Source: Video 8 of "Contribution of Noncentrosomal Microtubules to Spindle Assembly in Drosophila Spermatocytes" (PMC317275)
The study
The authors film living Drosophila primary spermatocytes through meiosis I. They compare control cells with cells in which the centrosomes are kept near the plasma membrane, away from the nucleus, either by mutation in the gene asp or by the microtubule-depolymerising drug colcemid.

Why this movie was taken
It is the colcemid case, to be compared with control and asp movies. Adult males were fed colcemid for 8-12 h, the testes were dissected, and the drug was inactivated under the microscope with a 1-s pulse of 350 nm light so that microtubules could regrow. The cells carry GFP-alpha-tubulin (microtubules) and His2AvD-YFP (chromosomes), shown as two overlaid confocal channels. The paper does not state the display colours; in the frames tubulin is probably the yellow-green signal and chromosomes the orange-red one. Single panel, with parts of neighbouring cells in view. No clock or scale bar is visible; most recordings in the study used 15-30 s intervals, but the interval here is not stated.

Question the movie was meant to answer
How do microtubules and chromosomes behave during meiosis I in a cell treated this way, and how far does division proceed?

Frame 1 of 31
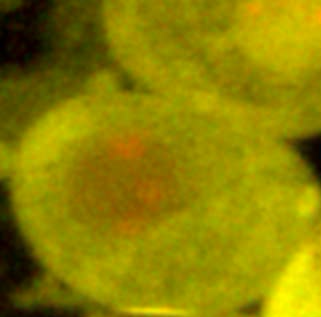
This cell is a *Drosophila* primary spermatocyte, a large cell preparing for the first meiotic division, in which paired homologues (bivalents) should separate. In untreated spermatocytes, the centrosomes sit at the plasma membrane during growth, then move to the nucleus with their asters at meiotic entry and separate. After the envelope becomes permeable, they organise most of the bipolar spindle. Colcemid removes the microtubules this migration needs, so centrosomes can be left at the cortex. Inactivating the drug with light then lets tubulin polymerise again, which tests whether chromosomes and nucleus can build a working spindle without centrosomes beside them, and whether that spindle can support anaphase and cytokinesis.

The cell now appears to be in late prophase I, with its nucleus still closed to most tubulin: GFP-tubulin fills the cytoplasm but is reduced in a rounded, off-centre nuclear region. His2AvD marks about three separate chromatin masses near the nuclear edge, consistent with the major bivalents (X-Y, second and third) condensing in separate territories. Tubulin is mostly diffuse, with no spindle or clear aster, as expected if the polymer is still largely depolymerised. Tubulin is brighter in a broad patch between nucleus and cortex and in a small spot at the opposite cortex; either could be early regrowth around a centrosome, but this single optical plane cannot establish that.

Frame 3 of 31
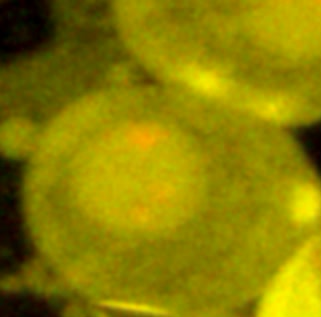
The nuclear envelope has lost its barrier to tubulin, so the spermatocyte is now entering prometaphase I. GFP-tubulin, first excluded from the nucleus, came level with the cytoplasm and then rose above it. Simple mixing would stop at equality. The excess therefore suggests that tubulin is retained there, or that the nuclear space, free of organelles and probably still wrapped in membranes as in other fly spermatocytes, holds more soluble protein per volume. The haze is even and has no fibres, so it is not yet a spindle. The three bivalent masses remain apart in their territories.

The small tubulin focus at the cortex far from the nucleus has grown and brightened, as expected of a centrosome nucleating microtubules after drug inactivation. It remains at the membrane. Two more foci have appeared along the border with the neighbouring spermatocyte and probably belong to that cell. The broad patch between nucleus and cortex has faded, so it was probably not an aster.

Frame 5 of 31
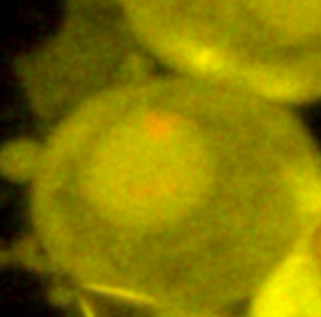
The spermatocyte is still in early prometaphase I, with a permeable nucleus but no spindle. Tubulin in the nuclear space remains enriched and even, with no visible fibres near the bivalents, so chromatin has not yet gathered microtubules around itself. A tubulin-poor rim still surrounds this space, which fits organelles and membranes packed around it and keeping the region distinct after permeabilisation.

One bivalent stays compact against the nuclear edge, while the other two fade to a faint smear. They have probably slipped out of the focal plane, since His2AvD should not leave condensed chromatin this fast.

The cortical focus stays at the membrane, far from the nucleus, but becomes dimmer and broader. This could be an aster spreading its microtubules or simple defocus; one of the neighbour's foci blurs too, which favours defocus. Those foci now lie clearly on the neighbour's side of the boundary, supporting their assignment to that cell.

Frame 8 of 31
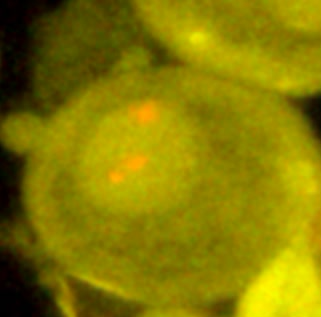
The spermatocyte remains in prometaphase I without a spindle. Its bivalents are condensed, but no microtubule bundles have formed around them. The two faint masses have returned step by step as compact His2AvD bodies, which supports the earlier view that they had only left the focal plane. They now lie close together near the middle of the nuclear space, while the third stays at its edge. The smaller body could be a separate bivalent or part of its neighbour; one plane cannot tell. Their new position may reflect chromosome movement or simply a different level of the nucleus.

Tubulin in the nuclear space is still even, but its excess over the cytoplasm is weaker and the region looks slightly smaller. Some tubulin may be redistributing, though a focal shift would look similar. The cortical focus remains a broad, dim patch at the far membrane, so the presumed centrosome has made no visible approach to the chromosomes. Any early spindle assembly here would probably have to start without it.

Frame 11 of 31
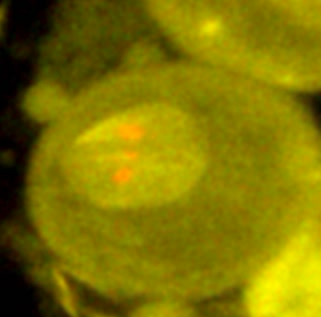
The spermatocyte is now building a spindle inside its nuclear space, with no aster visible at either end. After a long phase of even tubulin, the first faint streaks appeared along the nuclear boundary, both beside the uppermost bivalent and on the opposite edge, where no chromatin touches them. They then quickly became distinct. The strongest bundle runs along the boundary from that bivalent and tapers to a point; a thinner one leaves the middle chromatin mass, and weak fibres converge on the opposite side. The nuclear space has lengthened along the fibres, suggesting that the growing bundles stretch its membranes.

The cortical focus remains faint at the far membrane with no visible fibres reaching the spindle, so these microtubules probably arise locally. The bright boundary favours nucleation or capture at the surrounding membranes, while the fibre beside chromatin leaves room for a chromosome-driven route. In other light-pulsed fly spermatocytes, microtubules regrow from the membranes, the nucleoplasm and the kinetochores [PMC4042853]. Motors may be gathering the ends into poles.

The three His2AvD masses now line up across the fibre axis, hinting at early bi-orientation, although focal shifts could contribute.

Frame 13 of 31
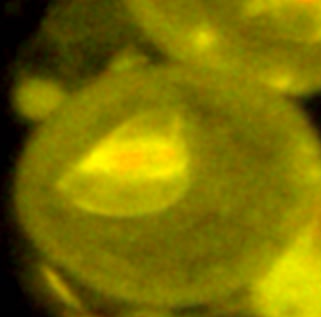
The spermatocyte has rapidly turned its sparse bundles into a dense spindle, still inside the nuclear space and still without asters at its ends. The edge bundle thickened first, along with a bundle reaching the opposite boundary. Strong GFP-tubulin bundles then surrounded the chromatin, roughly twice as bright as the cytoplasm. Such acceleration fits microtubules seeding more microtubules while motors crosslink them, although a focal shift may exaggerate the jump. One end tapers while the other stays broad, so pole focusing looks uneven.

The nuclear boundary is now drawn into corners and carries tubulin of its own: a strand runs up to one corner, and a thin rim lines the far edge away from the spindle, brighter than most of the haze inside it. Microtubules therefore probably also grow along the surrounding membranes and push on them. The densest bundles gather around the chromosomes, but assembly is not confined there.

The earlier line-up did not last: one bivalent stretched along the fibres, perhaps under kinetochore tension, and a small His2AvD mass now lies toward the broad end. The remaining mass has joined the main group, left focus, or been masked by the bright spindle. The cortical focus remains at the far membrane, strengthening the case for acentrosomal assembly.

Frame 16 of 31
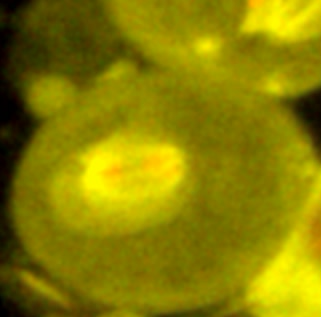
The spermatocyte has probably just entered anaphase I, its homologues starting to separate on a spindle with no visible asters. The spindle first grew wider and denser while chromatin gathered into one central His2AvD mass, as expected if the bivalents were balanced between opposing pulls. In the newest frame two masses lie apart, one near each end. In Drosophila males, which lack crossovers, such a release requires separase to cut UNO, a protein that conjoins the homologues independently of cohesin [PMC7529252]. All the cells in view brightened at the same step, so the focal plane or illumination probably changed too. Part of the sudden split may be a new level of the spindle, and continued separation is needed to confirm anaphase.

The spindle has hardly lengthened, so the movement looks like chromosome-to-pole transport (anaphase A) rather than poles pushing apart. Tubulin is now strongest at the ends and weaker between the masses, consistent with kinetochore fibres shortening poleward. Both ends are blunt, so tight pole focusing seems unnecessary.

The nuclear space lost its sharp corners and edge bundles at that same step, which favours the change of plane over relaxed tension. The cortical focus remains far away, and the upper neighbour also appears to have a spindle separate from its membrane foci.

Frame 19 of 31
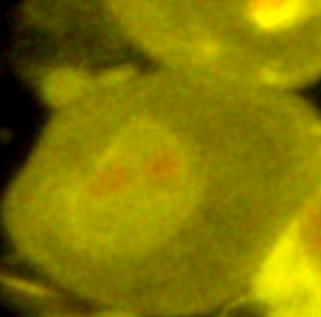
The spermatocyte appears to be dismantling most of its spindle, as expected late in anaphase, when falling Cdk1 activity and fibre shortening remove kinetochore microtubules. The dense GFP-tubulin at the ends changed little at first, then faded over two frames nearly to the level of the nuclear haze, leaving only a weak strand along one edge. The first part of this loss came while the upper neighbour kept a bright spindle and sharp membrane foci, so it is probably real disassembly and not bleaching or defocus. Those foci blur only in the last frame, where a focal shift may exaggerate the loss.

The two His2AvD masses persist and are about a fifth farther apart than when they first appeared, which supports homologue separation. Yet they span only about one-sixth of the cell's length. The anaphase reading remains probable but provisional: segregation is short here, or its main axis lies partly out of plane. Their softer edges could be defocus or early decondensation.

The nuclear space has broadened, and the cell has flattened on one flank and bulged beside it, perhaps through early cortical contractility. No central spindle or clear furrow is visible yet.

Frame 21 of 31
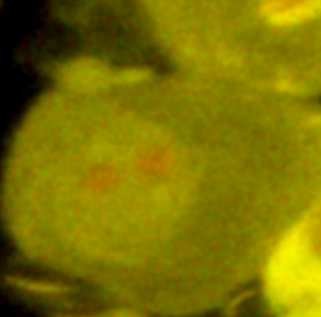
The spermatocyte has lost the last visible part of its spindle and sits in a late-anaphase or telophase-like state, with no new microtubule array between the chromatin masses yet. The remaining edge strand dissolved first, then the tubulin-rich nuclear haze lost contrast and blended toward the nearest cortex. This could be mixing as the surrounding membranes loosen or rearrange, though a tilted or shifted focal plane would also blur that border.

The two His2AvD masses became rounder but kept nearly the same spacing, so separation has stalled in this view. That is consistent with completed short-range segregation, but does not prove it.

The flattened flank has rounded out, which weakens the earlier suggestion of cortical contractility; the cell may simply have relaxed or shifted, and no furrow has formed. Tubulin foci persist at the far cortex, still without visible links to the chromosomes. The upper neighbour keeps its spindle, so spindle loss is not shared across the field.

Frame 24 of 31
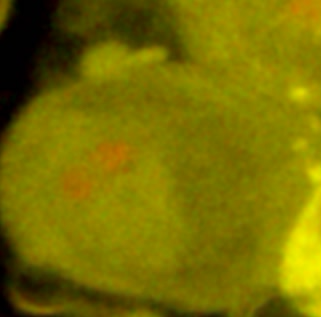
The spermatocyte remains in a telophase-like state without a central spindle or furrow, so chromosome separation has not yet led to visible division. In control spermatocytes, interpolar and peripheral microtubules normally bundle between the separating chromosome sets and direct a furrow there. Here, GFP-tubulin stays diffuse between the two His2AvD masses. The masses turn together and end slightly closer, which argues against continuing spindle elongation; rotation or tilt of the nuclear region could explain this without any rejoining.

The tubulin-rich nuclear haze still has a clear border toward the far side of the cell, so its earlier fading was not complete mixing. Surrounding membranes probably still limit its spread.

Several tubulin foci sharpen near the far cortex, probably partly through refocusing, but still show no link to the chromosomes. The upper neighbour's spindle tubulin now fades around its visible chromatin, so its spindle may simply be breaking down later, although it also lies partly out of view.

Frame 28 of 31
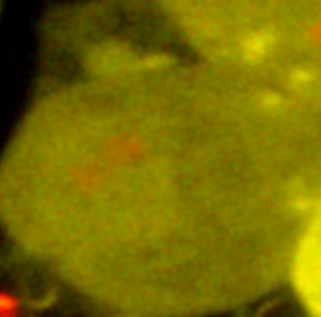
The spermatocyte seems to be leaving meiosis I without dividing its cytoplasm: it stays telophase-like, with no central spindle or furrow. The two His2AvD masses first drew about a fifth closer in view, then returned to their earlier spacing, so rotation or tilt of the nuclear region explains the approach better than rejoining. Over the last two frames they grew fainter and less defined. Telophase decondensation would do this, although chromatin drifting out of focus or bleaching would look similar.

The border of the tubulin-rich nuclear haze gradually loses contrast, so its tubulin may be equalising with the cytoplasm as the nuclear region reorganises, again with some defocus possible.

Asters, by contrast, persist near the cortex. Several foci remain near the far membrane, and a star-shaped one sharpens in the upper neighbour, probably its earlier focus coming back into view. Polymerisable tubulin is therefore present nearby, so residual colcemid alone poorly explains the missing central spindle. Interpolar bundles normally help to build and keep a furrow, so their absence may contribute to the lack of one. It cannot be the whole explanation, because in an asp cell from the same study the cortex indents between membrane asters, beside peripheral microtubule bundles and away from the spindle.

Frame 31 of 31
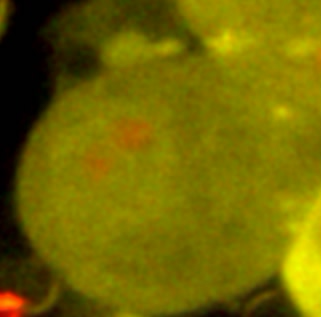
The spermatocyte ends the movie undivided, with two chromatin groups still sharing one cytoplasm and no spindle, central spindle or clear furrow. The His2AvD masses regained contrast as separate rounded bodies and kept nearly the same spacing. Much of their recent fading was therefore defocus, and decondensation is unproven. The larger mass hints at an unequal split, but one plane cannot measure chromosome content.

The cell's outer flank moved inward within one frame without indenting, while the nuclear region and the material beside that flank moved the same way. The cell was therefore mostly displaced, which is not cytokinesis. The nuclear haze stays weak, so tubulin retention there is probably ending.

Foci persist near the cortex and the upper neighbour's border. Since asters can also position furrows, a later or out-of-plane furrow remains possible. Overall, a spindle without visible asters at its poles assembled and probably separated homologues over a short distance, but neither robust segregation nor cytokinesis was seen.

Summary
A spermatocyte normally builds its meiosis I spindle mainly from centrosome asters beside the nucleus. Here at least one presumed centrosome stayed at the far cortex, and microtubules assembled around the chromosomes and along the nuclear boundary instead. Times are frame numbers, since the interval is unknown. In frame 1 the nucleus excluded tubulin and held about three condensed bivalents. By frame 3 it had become permeable and tubulin-rich (about 1.3 times the cytoplasm), yet it showed no fibres through frame 8. Faint streaks appeared first at the nuclear boundary (frames 10-11), and by frame 13 a dense spindle without visible asters had formed, with tubulin still lining the boundary. The spindle stayed within the nuclear space, so surrounding membranes probably confined it. By frame 16 one central chromatin mass had become two, near opposite blunt ends, which is probably anaphase I, although the imaging plane or illumination changed at that step. Spindle tubulin faded by frame 19 and was gone from view by frame 21. The two masses reached only about one-sixth of the cell's length apart, and the cell remained undivided through frame 31, with no central spindle seen.

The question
The movie answers partly. Microtubules assembled at the nuclear boundary and near chromatin (frames 10-13) while the visible cortical focus stayed away (frames 3-16), so a bipolar spindle can probably form without centrosomes at its poles. One optical plane cannot exclude a centrosome above or below, and this cell's other centrosome pair was never identified. Chromosomes condensed, gathered and probably separated. Their spacing grew by about a quarter after frame 16 and stopped by frame 21, whereas in the control movie the chromosome sets moved more than two-fifths of the cell's length apart. Full segregation is therefore unproven. Division seems to stop there: no central spindle or furrow appeared in frames 21-31, while the control showed both. Either could lie out of plane here or come later.

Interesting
1. Tubulin exceeded its cytoplasmic level in the nuclear space before fibres appeared (frames 3-8). Similar enrichment is reported in other fly cells, and in worm oocytes the crowding of organelles outside the spindle region is enough to explain it [PMC11222656]. Membranes may therefore concentrate tubulin for local assembly without any binding matrix. The enrichment is fairly certain, its cause here is not. An inert fluorescent protein of similar size, photobleaching recovery and a membrane marker could separate exclusion from retention.

2. The earliest tubulin streaks lay along the nuclear boundary on two sides, one of them away from chromatin (frames 10-11), and a rim persisted there beside the spindle (frames 12-15). Envelope remnants may therefore nucleate or capture microtubules. Confidence is moderate, because another study of light-pulsed spermatocytes found regrowth at membranes, in the nucleoplasm and at kinetochores [PMC4042853], and one plane could miss the last. EB1-GFP tracking of growing ends, with membrane, kinetochore and gamma-tubulin markers, would locate the origin.

3. The spindle disappeared without visible lengthening or a central array, while foci persisted near the cortex (frames 19-31). In normal spermatocytes, peripheral astral and interior microtubules coalesce into the central spindle [PMC8870657], so distant asters may fail to supply their share. Confidence is low, because some foci belong to neighbours and residual colcemid remains possible. A missing central spindle also need not prevent furrowing: in an asp cell of the same study the cortex indented between membrane asters, away from the spindle. Z-stacks with centriole, Feo and Pavarotti markers, plus light-pulsed controls whose centrosomes reached the nucleus, would test this.

